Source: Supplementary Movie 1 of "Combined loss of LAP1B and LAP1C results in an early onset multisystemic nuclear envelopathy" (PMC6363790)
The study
The authors grow primary skin fibroblasts from patients homozygous for a nonsense mutation in TOR1AIP1, the gene for the inner nuclear membrane protein LAP1, and compare them with fibroblasts from unrelated controls, testing nuclear structure, growth and cell movement.

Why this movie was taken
It is the control in a scratch wound assay; two companion movies show cells from two patients. These are unaffected control fibroblasts (well D2), seeded at 20,000 per well in a 96-well plate, grown overnight to a monolayer and scratched with a WoundMaker tool. Imaging is phase contrast in an IncuCyte ZOOM, ×20 objective, with no fluorescent marker. It is a single panel; the scratch is the horizontal cell-free band in the first frame. Images were recorded every 2 h. The legend gives 126 h in total, but the printed clock runs from day 0, 0:00 to day 5, 18:00 (138 h). Scale bar 300 µm; field 1.43 × 1.97 mm.

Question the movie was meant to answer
How do control fibroblasts behave after a scratch, and does the cell-free area change over time?

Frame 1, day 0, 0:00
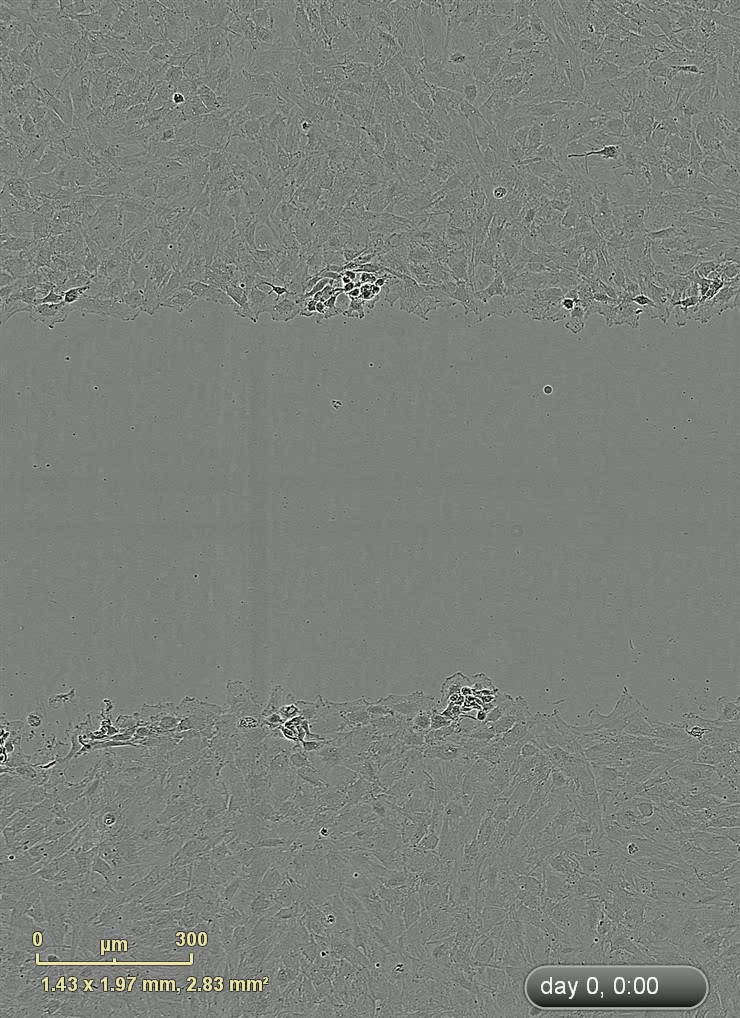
Dermal fibroblasts are the migratory, matrix-producing cells of connective tissue, and these come from an unaffected donor. In culture they spread on the substrate through integrin adhesions and contractile actin bundles. A scratch removes their neighbours on one side; in fibroblasts generally, that free edge and signals from damaged cells promote Rac-driven lamellipodia toward the space, while the nucleus is repositioned rearward through its links to the cytoskeleton. That nuclear coupling is why an inner nuclear membrane protein such as LAP1 could matter for movement. The control shows how cells with presumably normal LAP1 refill a gap, by migration, division or both, which unlabelled phase contrast cannot always separate.

The monolayer has just been wounded and repair has barely begun. Flat, closely packed fibroblasts, many elongated and locally aligned, cover both sides of a gap roughly 750 µm wide that holds almost no cells. Clumps of refractile, rounded or crumpled cells along both margins are probably cells torn and pushed aside by the tool, some perhaps dying. Between them, edge cells are still attached, and some already have broad, thin margins facing the gap, either early lamellipodia or remnants of their spread shape; one frame cannot tell which.

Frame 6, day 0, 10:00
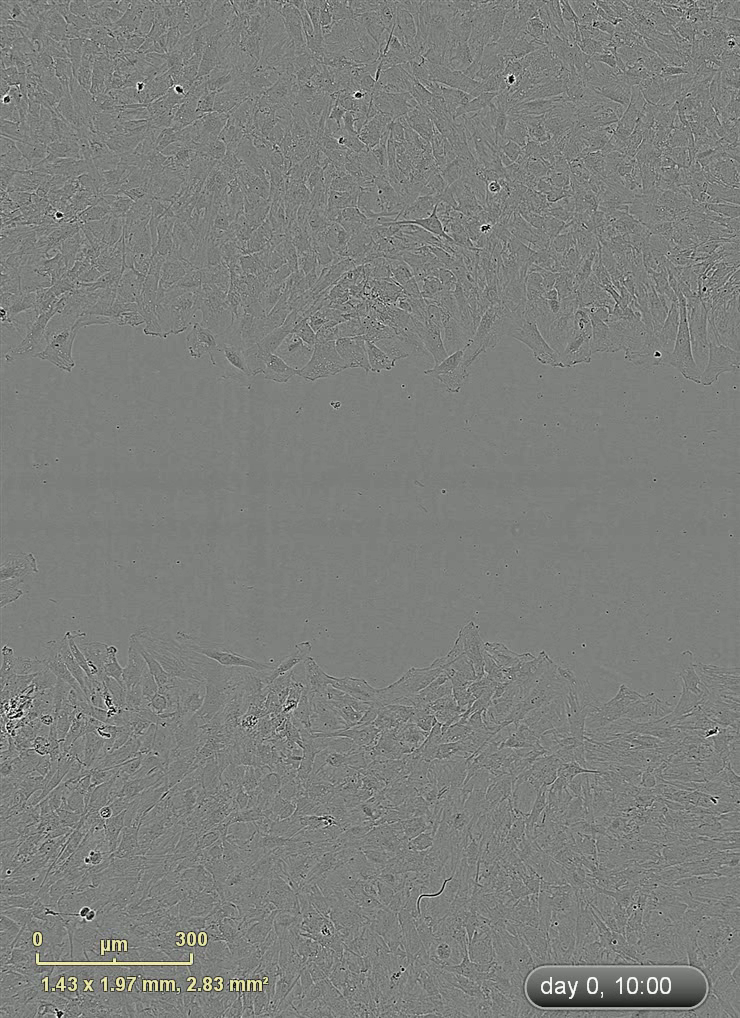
The control fibroblasts have begun closing the wound by moving both margins inward. The gap has narrowed from about 750 to roughly 570 µm, with each front advancing some 80-90 µm, or about 8 µm/h. Fibroblasts typically need about a day to divide, so this early advance probably comes mainly from spreading and migration.

The fronts move at this pace from the first 2 h, without a visible lag. The quickest change is in the large clump on the upper margin: its refractile, rounded cells spread within 2 h into a scalloped lobe that pushes into the space and is flat by 4:00. Those cells were therefore displaced but viable rather than dying. Edge cells elsewhere lengthen and extend broad, thin margins, turning a fairly straight front into an uneven one. These are probably Rac- and Arp2/3-driven lamellipodia anchored by new adhesions, with actomyosin pulling the cell body after them.

Most cells stay in contact with those behind, so the front moves as a loose sheet; cells at the field's side lie well ahead of it and may have entered from outside. Some refractile clusters persist, most of all one beside the lower front.

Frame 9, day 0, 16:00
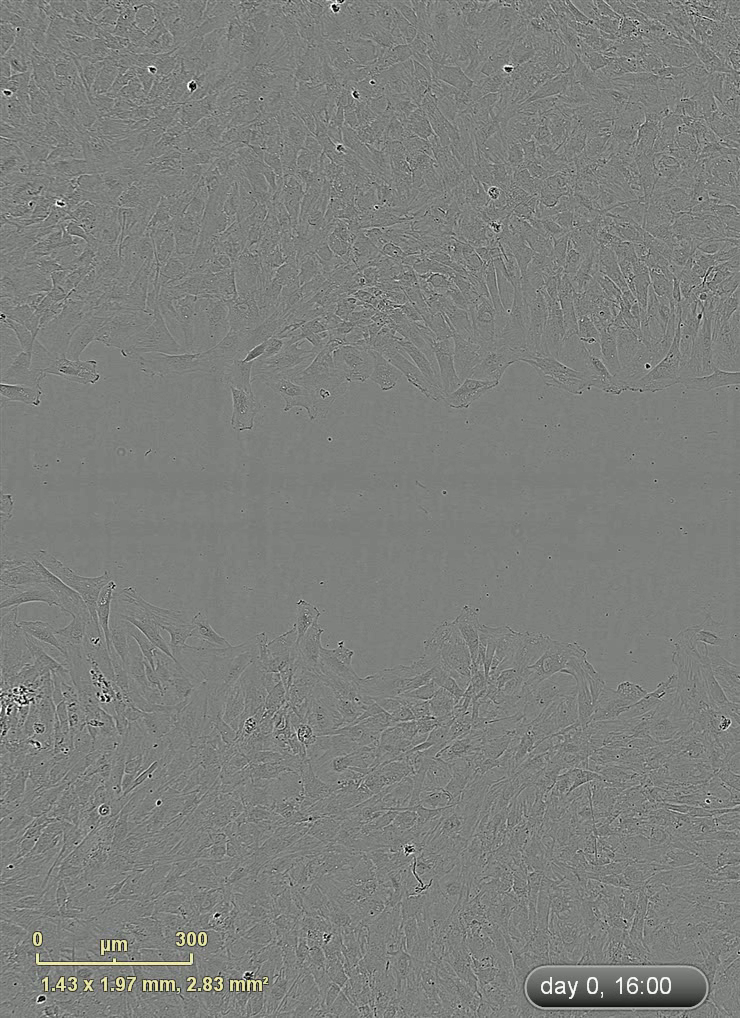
The control fibroblasts keep closing the wound at much the same pace: the gap falls from about 570 to roughly 470 µm, or about 8 µm/h per side. The advance is patchy, though. Part of the lower sheet gains over 100 µm and catches up with the cells that lay ahead at the field's side, while its middle moves much less. Such differences probably reflect how well edge cells keep polarity and traction against neighbours behind them. A few upper-margin cells now lie almost free of the sheet, as expected where fibroblast cell-cell adhesion is weak.

One lower-edge cell shortened into a thick, refractile body with a long tail at 14:00; a flat cell occupies its place by 16:00. That fits contraction and respreading, or mitotic rounding, but I cannot resolve two daughters. Close-set pairs of thick spindle cells, one at each sheet, could be recent daughters, so division may already contribute.

The largest refractile clump stays put as cells move ahead of it, so some of that material is probably dead or non-migrating.

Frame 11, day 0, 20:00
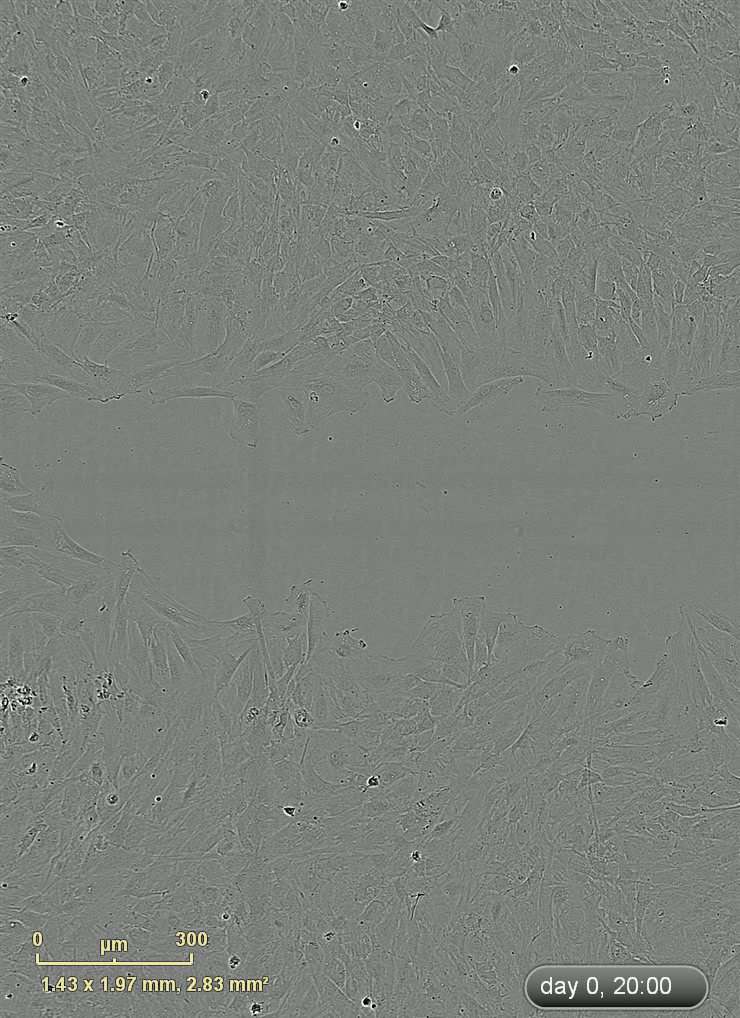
The control fibroblasts go on closing the wound at nearly the same rate: the gap falls from about 470 to roughly 410 µm, or 7-8 µm/h per side, so there is no sign of the repair slowing yet. The two sheets are organised differently. Many lower-front cells point into the gap, some stretched over 100 µm with thin trailing tails, as expected when protrusion and forward traction outpace release of rear adhesions. Several upper-edge cells instead lie along the margin, which looks straighter as neighbours draw level with the cells that had nearly left the sheet; these cells probably have weaker polarity toward the space, or are under tension along the edge.

At one side of the field, several cells now fill much of the gap, probably joined by arrivals from outside, so the space there closes first.

Well behind the front, a few cells become compact and refractile, one passing through a spiky, star-like shape. This could be mitotic rounding or death; no daughters are resolved.

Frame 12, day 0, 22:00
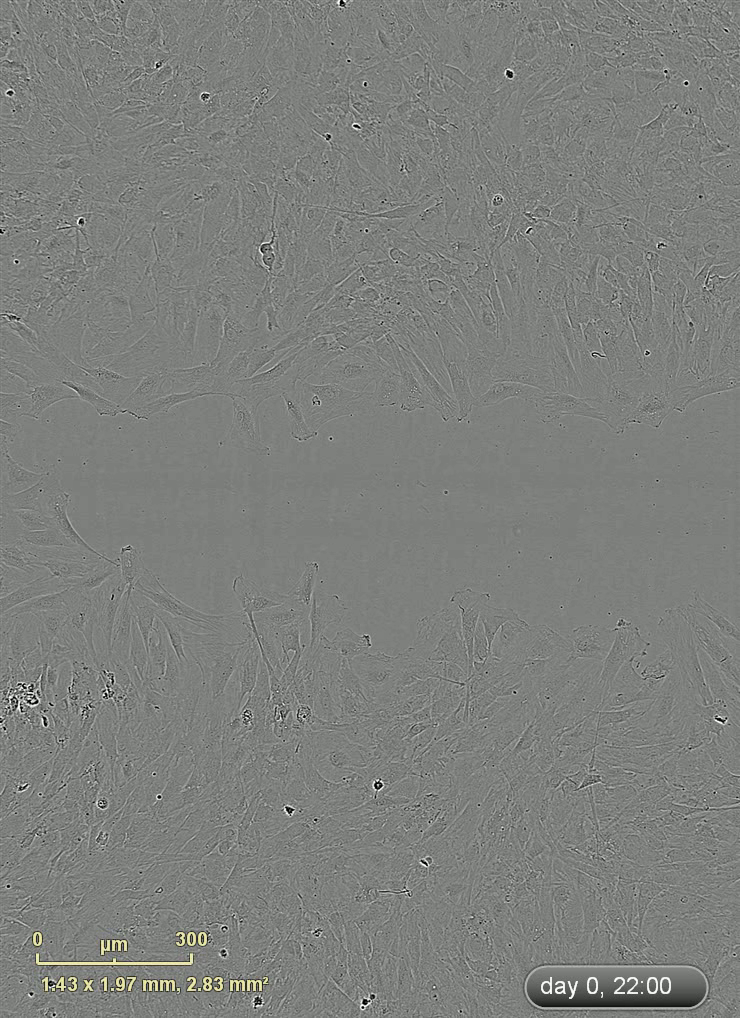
The control fibroblasts keep refilling the wound at about the same average pace, with the gap now roughly 380 µm, but the advance is concentrated in a few leading cells. Two neighbours on the lower front push their leading edges about 30-40 µm in 2 h, over twice the average rate. One spreads a broad front while a thin tail over 100 µm long still ties it to the sheet, probably because its rear adhesions release late. A third cell's tip barely advances while its body thickens close behind, probably catching up with an earlier protrusion.

Beside them, a cell that looked ragged has spread a thin, ruffle-edged margin, so it is viable. Most upper-edge cells still lie along the margin, though one has narrowed and now points into the gap.

Deep in the upper sheet, a cell has newly become refractile and possibly two-lobed between long processes, which could be late mitosis or contraction.

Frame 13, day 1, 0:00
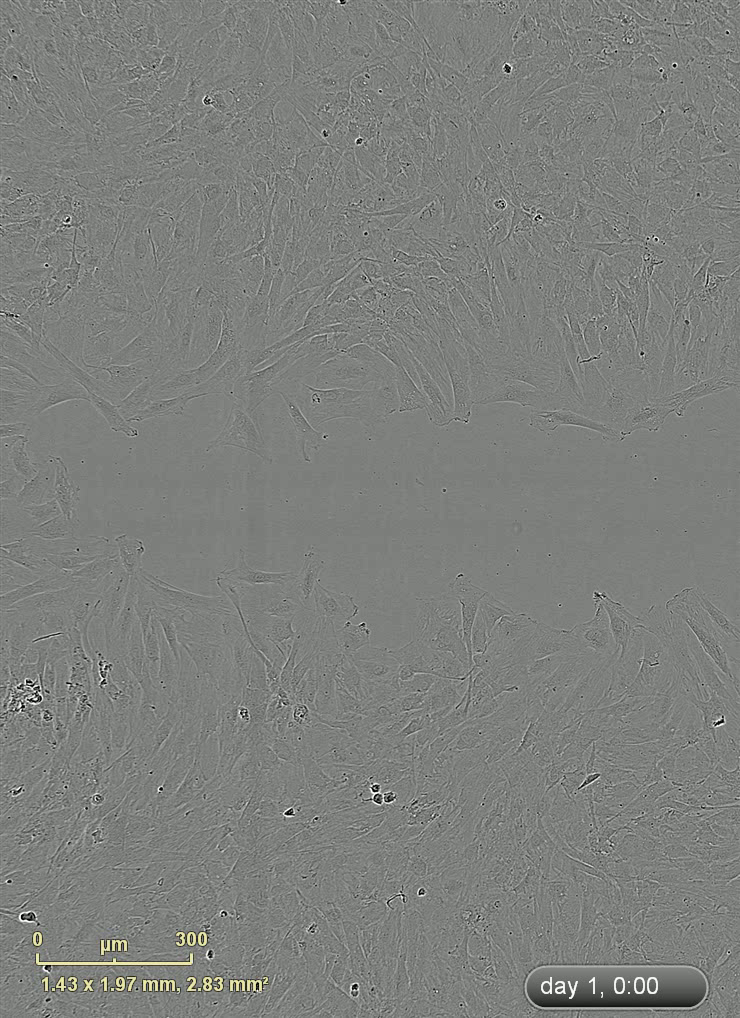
The control fibroblasts keep closing the wound by uneven migration, narrowing the gap from about 380 to roughly 350-360 µm. The upper margin is becoming more active: one elongated cell extends its leading tip about 40 µm and now stands almost free of the sheet, and another cell's tip gains about 35 µm. Lower leaders advance 30-50 µm behind ruffled margins, probably lamellipodia, while some edge cells barely move.

At the field's side, a cell that trailed a long process becomes compact, probably because its rear adhesions released and actomyosin pulled the tail in. The long "tail" noted at 22:00 on the lower front now ends in its own tip beside the leader, so it may belong to a separate cell.

The two-lobed refractile cell deep in the upper sheet is no longer refractile, which favours respreading after contraction or mitosis. In the lower sheet, three refractile bodies sit where one was prominent; division and apoptotic fragmentation both remain possible.

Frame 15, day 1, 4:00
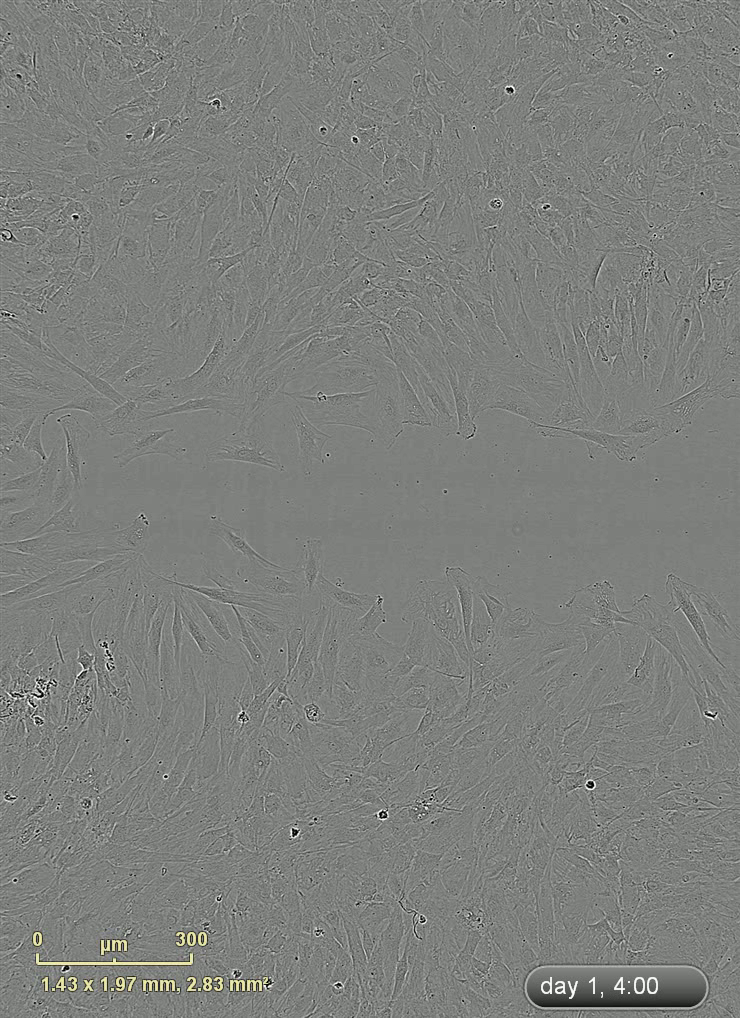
The control fibroblasts keep closing the wound at about 8 µm/h per side, narrowing the gap to about 300 µm, and increasingly by single cells running ahead. At the field's side the open stretch roughly halves as cells from the two margins appear to meet. A lower-edge cell that lay along the margin swung diagonally and carried its body some 60 µm into the space, while a spindle cell now sits almost free below the upper sheet, as expected of weakly adherent fibroblasts. One triangular upper cell instead turned along the edge.

Behind the lower front, spindle cells form a fan pointing toward the wound, probably aligned by shared traction. The long cell beside the former leader has shortened into its own spindle, confirming that it was separate.

One lower-edge cell rounded at 2:00 and a flat, ruffled cell replaced it by 4:00: contraction or division. Deeper, a refractile spindle became a small sphere, in mitosis or dying. The earlier three refractile bodies are reduced to one, without visible spread daughters, favouring loose or dying material over division.

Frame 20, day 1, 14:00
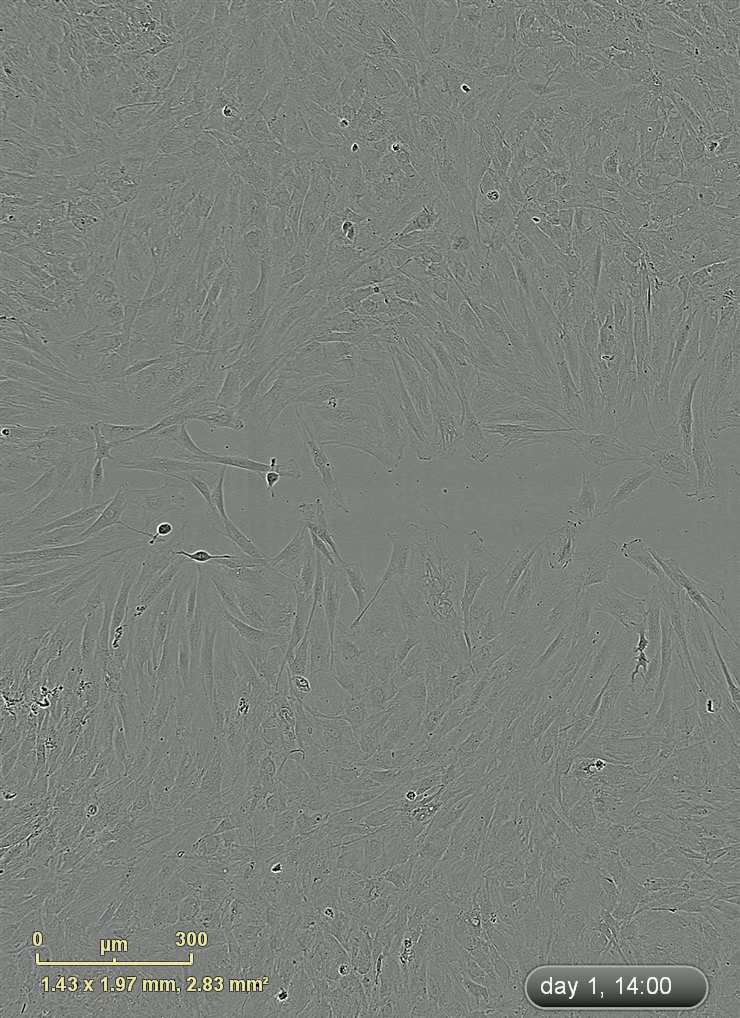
The control fibroblasts have nearly bridged the wound, and division now visibly accompanies migration. The open stretch narrows from about 300 to roughly 160-170 µm, near 6 µm/h per side on average, with both sheets contributing about equally where the gap is still fully open. The diagonal lower-edge cell moved across and touched a cell lying along the upper margin by 8:00. It stayed in contact as neighbours gathered, so the closed region grew inward from the field's side. Such contacts probably quiet local protrusion.

Two touching, equal-sized refractile spheres appeared in the upper sheet at 6:00 and another pair behind the lower front at 10:00. Each pair had lost its rounded form by the next frame, which fits cytokinesis and daughters respreading. An upper-edge cell that rounded at 6:00 was followed by two small cells ahead of the margin, probably its daughters. Several newly rounded or thickened cells near the meeting fronts at 14:00 may be entering mitosis or merely contracting.

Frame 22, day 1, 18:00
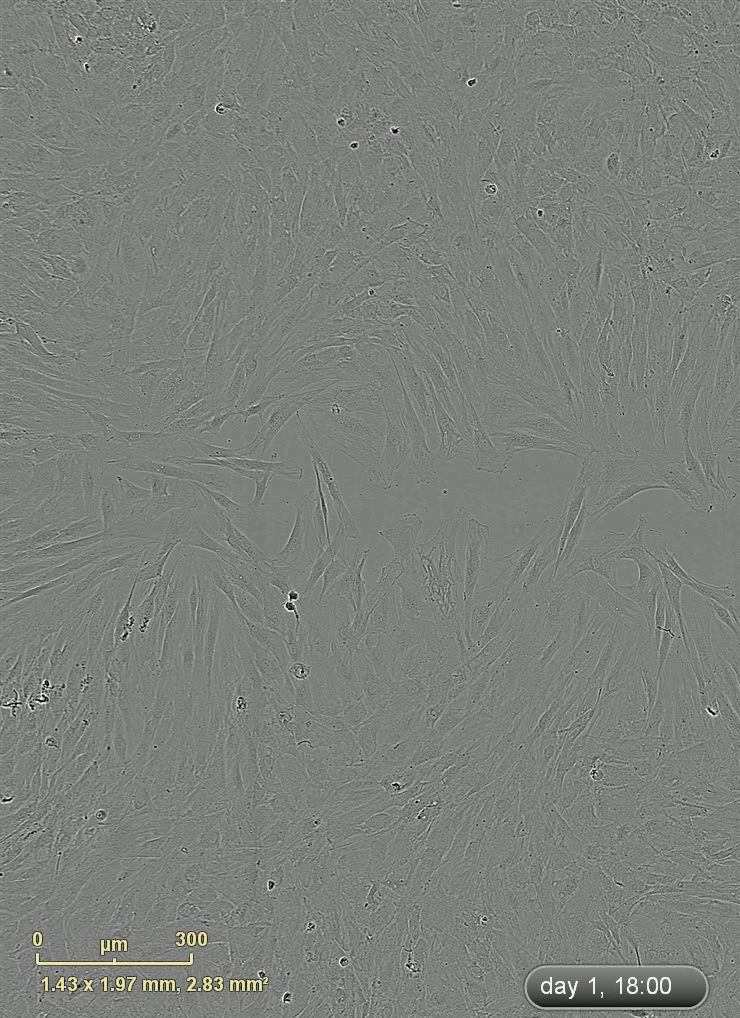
The control fibroblasts now break the last open stretch into pockets by bridging it. The mean open width falls from about 170 to 130 µm, near 5 µm/h per side, a little slower than on the first day, although the narrowest part of the middle is down to about 100 µm. Toward the far side, parallel spindle cells from the lower sheet reach the upper margin, and on the already closed side an upper cell pointing into the gap now touches lower cells. Some edges between contacts are concave arcs, as expected of contractile cells pulled between anchored ends.

The rounded or thickened cells near the meeting fronts at 14:00 lost that form by 16:00, with spread or spindle cells in their places. They were therefore viable, having either divided or contracted; single daughters cannot be traced. Behind the lower front, two touching, equal-sized refractile spheres appear at 18:00 where none stood at 16:00, probably late mitosis.

A granular, rounded cell nearby can be followed back to 16:00 on day 0, when it lay among the clumped material of the lower margin. Rounded for at least 26 h, it is not in mitosis, and is probably a stressed or dying cell brought forward with the sheet. Deeper in the lower sheet, the cell that turned star-shaped and dense at 18:00 on day 0 is still compact 24 h later, which favours death over mitotic rounding.

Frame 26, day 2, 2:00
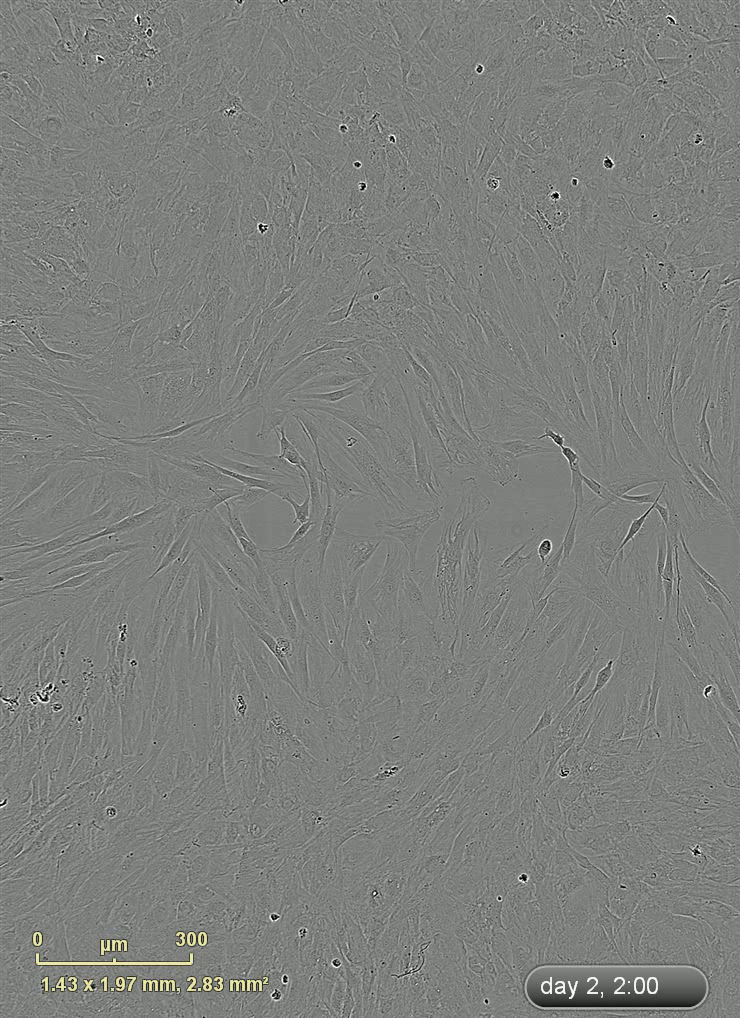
The control fibroblasts have turned the wound from a band into separate pockets. In the middle, broad-fronted lower cells advance until only a narrow strip separates some of them from the upper margin, so protrusion still drives closure where cells face open space. The pocket toward the already closed side, still about 110 µm across, shrank little after 22:00. Cells bordering it lie along its rim and form rounded, concave edges, so they probably move past or pull along the rim rather than into it. This patchiness is expected of weakly coupled fibroblasts.

Division continues beside the gap. The paired spheres behind the lower front lost that form by 20:00. An upper-sheet cell that rounded at 22:00 was replaced by two small, thick cells by 0:00, and two small touching spheres stood in the lower sheet at 0:00. At 2:00, two joined, thick refractile cells lie on the upper rim of the middle opening, as expected of daughters just separating. Another cell, round at 0:00 near the closed side, is followed at 2:00 by thick, ragged cell material in the same place; division or contraction would both fit.

The granular rounded cell persists and has moved about 50 µm farther toward the former gap, again too long-lived for mitosis and more like a stressed or dying cell.

